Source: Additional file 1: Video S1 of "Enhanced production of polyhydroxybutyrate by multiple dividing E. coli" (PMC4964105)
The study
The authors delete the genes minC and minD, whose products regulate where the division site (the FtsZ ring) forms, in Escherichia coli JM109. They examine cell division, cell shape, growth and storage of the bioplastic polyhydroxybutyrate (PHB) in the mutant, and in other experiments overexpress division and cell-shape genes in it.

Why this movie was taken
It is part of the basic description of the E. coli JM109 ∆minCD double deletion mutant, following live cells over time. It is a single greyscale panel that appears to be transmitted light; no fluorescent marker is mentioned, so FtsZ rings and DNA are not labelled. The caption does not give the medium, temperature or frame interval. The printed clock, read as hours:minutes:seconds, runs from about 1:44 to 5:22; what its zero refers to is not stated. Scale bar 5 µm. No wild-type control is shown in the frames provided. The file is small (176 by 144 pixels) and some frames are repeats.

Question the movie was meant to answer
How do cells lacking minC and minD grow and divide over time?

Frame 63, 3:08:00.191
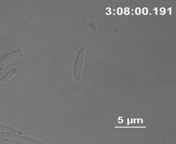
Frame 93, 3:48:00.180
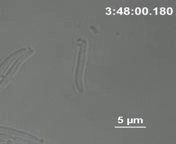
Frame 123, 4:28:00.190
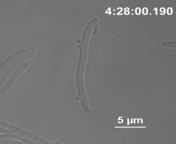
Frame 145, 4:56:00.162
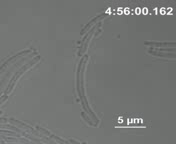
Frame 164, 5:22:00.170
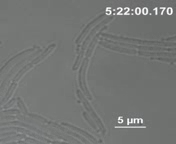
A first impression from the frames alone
Septation switches from poles only to a burst of interior septa at nearly 20 µm. Seen: the cell elongates from about 2 µm to nearly 20 µm without a resolved interior septum, then three sites become visible between about 4:36 and 4:50 and two more by 5:18. The sites at the lower end move inward in sequence: minicell, minicell, then a 2 µm growing cell. No clear new minicell forms on the central chain in this later period, though the uppermost end is hidden by the clock. Known: FtsZ amount and nucleoid layout both limit where rings form. Inference: the delay may end when enough FtsZ or divisome protein, or enough cleared gaps between nucleoids, supports several rings together. Ordinary growth with slowly maturing rings started earlier could also give apparent synchrony.

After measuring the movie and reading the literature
Mutant bacterium divides at both ends, then inside
In one movie, the only E. coli cell lacking MinC and MinD that could be followed throughout grew from about 3 to 19 µm while shedding four tiny end-pieces, then cut itself into six visible pieces within about 40 minutes; the one neighbour that could be checked does not show the same clean order, and similar bursts were already known.

What cannot be tested comes first. FtsZ and DNA are unlabelled, no second movie or wild type exists, and neighbours leave the frame. The proposed cause, and any length threshold, are therefore untested. The sequence rests on one of one fully followed lineage; the one scoreable neighbour speaks against a clean switch.

Without MinC and MinD, E. coli can divide at its poles, making DNA-free minicells, as well as in its interior. The central cell did one and then the other. By hand-traced midlines it grew from 3.0 µm at 2:30 to about 19 µm (18-20) at 4:36, doubling about every 48 minutes, with scatter and a slightly faster last interval. Four minicells were released: two at the top by 3:44, two at the bottom at 4:06 and 4:32. No interior septum is resolved until 4:36-4:38; five then appear by about 5:16. Repeated frames do not explain it.

How unusual is the clustering? Because length grows exponentially, about half of all "length times time" lies after 4:36. At a constant septation rate per length, five of five late has probability near 0.03, hardly changed by a uniform lag. This is suggestive, but post hoc and one lineage.

"Switch" is too strong. The last minicell came minutes before the first interior septum. The top pole had been quiet for nearly an hour already, so later silence at one visible old pole says little. In the left chain, a piece about 6 µm long separated by 3:54-4:00, while a probable minicell left the same cell's tip at about 3:42-3:50. Its full length is off-frame, so a threshold is not strictly refuted.

The best explanation, inferred, is known Min-less behaviour: many sites sharing limited division machinery, imperfect chromosome segregation and randomised waiting times. The nearest paper, PMC4121188, measured and modelled this in E. coli minB- cells; its polar waits were longer on average than interior ones, contrary to this cell's order. B. subtilis minD cells sometimes grow very long and then divide at several places together, attributed to ring competition and an FtsZ threshold (PMC7078482). Depleted E. coli filaments reactivate all sites once FtsZ returns (PMC5061873).

The source paper cites this video for simultaneous multiple fission and minicells, without timing, length or order. Figures 1, 2 and 4 are SEM snapshots for morphology; ftsZ overexpression lengthened cells, which does not favour a simple FtsZ shortage. Supplement text adds nothing. Figures 3, 5, 6 and 7 were not opened.

Verdict: a genuine single-lineage sequence of a known kind; what is left as new is its order alone, and the mechanism cannot be decided here.

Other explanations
(1) Chance: irregular septation at constant rate per length (about 0.2). For: exponential length puts about half the exposure after 4:36; n=1, chosen for its look. Against: about 5 interior septa expected earlier, none seen; P about 0.03.
(2) Length or FtsZ threshold switching polar to interior division (about 0.1). For: all five interior septa of the one lineage appear at or above 19 µm. Against: 1 of 1 scoreable neighbours separated a piece about 6 µm long by 4:00 with its pole probably still active; the last minicell precedes the first interior septum by only 4-6 min. Not tested: FtsZ amount; neighbour's full length.
(3) Recovery from an external block such as outgrowth, DNA damage or imaging stress (about 0.05). For: starts as a small isolated cell; lower-left and right clusters also show interior septa at 4:24-5:00; growth slightly faster in the last interval. Against: no growth arrest; minicells pinch off throughout, so the machinery works; the left chain divides internally by 4:00.
(4) Septa present earlier but unresolved at 176 x 144: can add apparent synchrony but a uniform lag barely changes P, and minicell dots and the neighbour's notch are resolved. Septa before constriction cannot be excluded.

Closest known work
NEAREST: PMC4121188 (opened, selected passages), E. coli minB- division timing. Same: filaments, minicells, long random waiting times, sites competing, larger compartments dividing sooner, segregation defect. Differs: polar waits longer on average than non-polar; no switch described in the passages read. What is left as new: one lineage's full order (4 minicells, then 5 interior septa from about 19 µm), without mechanism.
PMC7078482 (opened, selected passages): B. subtilis minD. Same: occasional long intervals give very long cells, then multiple simultaneous or slightly offset divisions; FtsZ threshold under ring competition. Differs: other species, FtsZ labelled, medial divisions about twice as frequent as minicells.
PMC5061873 (opened, selected passages): FtsZ-deprived E. coli filaments reactivate all sites once FtsZ returns. Differs: imposed depletion, Min present.
PMC6147132 (opened, selected passages): E. coli ΔminC time-lapse, 0.76 minicells per whole cell without drug. Differs: damage disposal, not interior bursts.
PMC4964105 (source): multiple fission asserted, no temporal order.
PMC3856364 (opened): review, minicells in min mutants.

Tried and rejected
Splicing or repeat frames creating the burst: rejected, the clock advances in 2-min steps apart from regular repeats. Growth arrest before the burst: none; slight late acceleration (34.5 min interval) within tracing scatter, unresolved. New polar minicells on the central chain after 4:36: candidate dots at the bottom tips and near (79,40) are explained by earlier minicells or new pole tips; unresolved, not proved absent. Apparent new tip bud in the right cluster at 5:12: contact with a debris dot, rejected. Detection delay as sole cause of clustering: P stays 0.024-0.029 for lags of 0-40 min. Length at first interior septum in neighbours: not measurable, filaments leave the frame. Steps not done: second annotator, blind timing of septa, automated tracing.

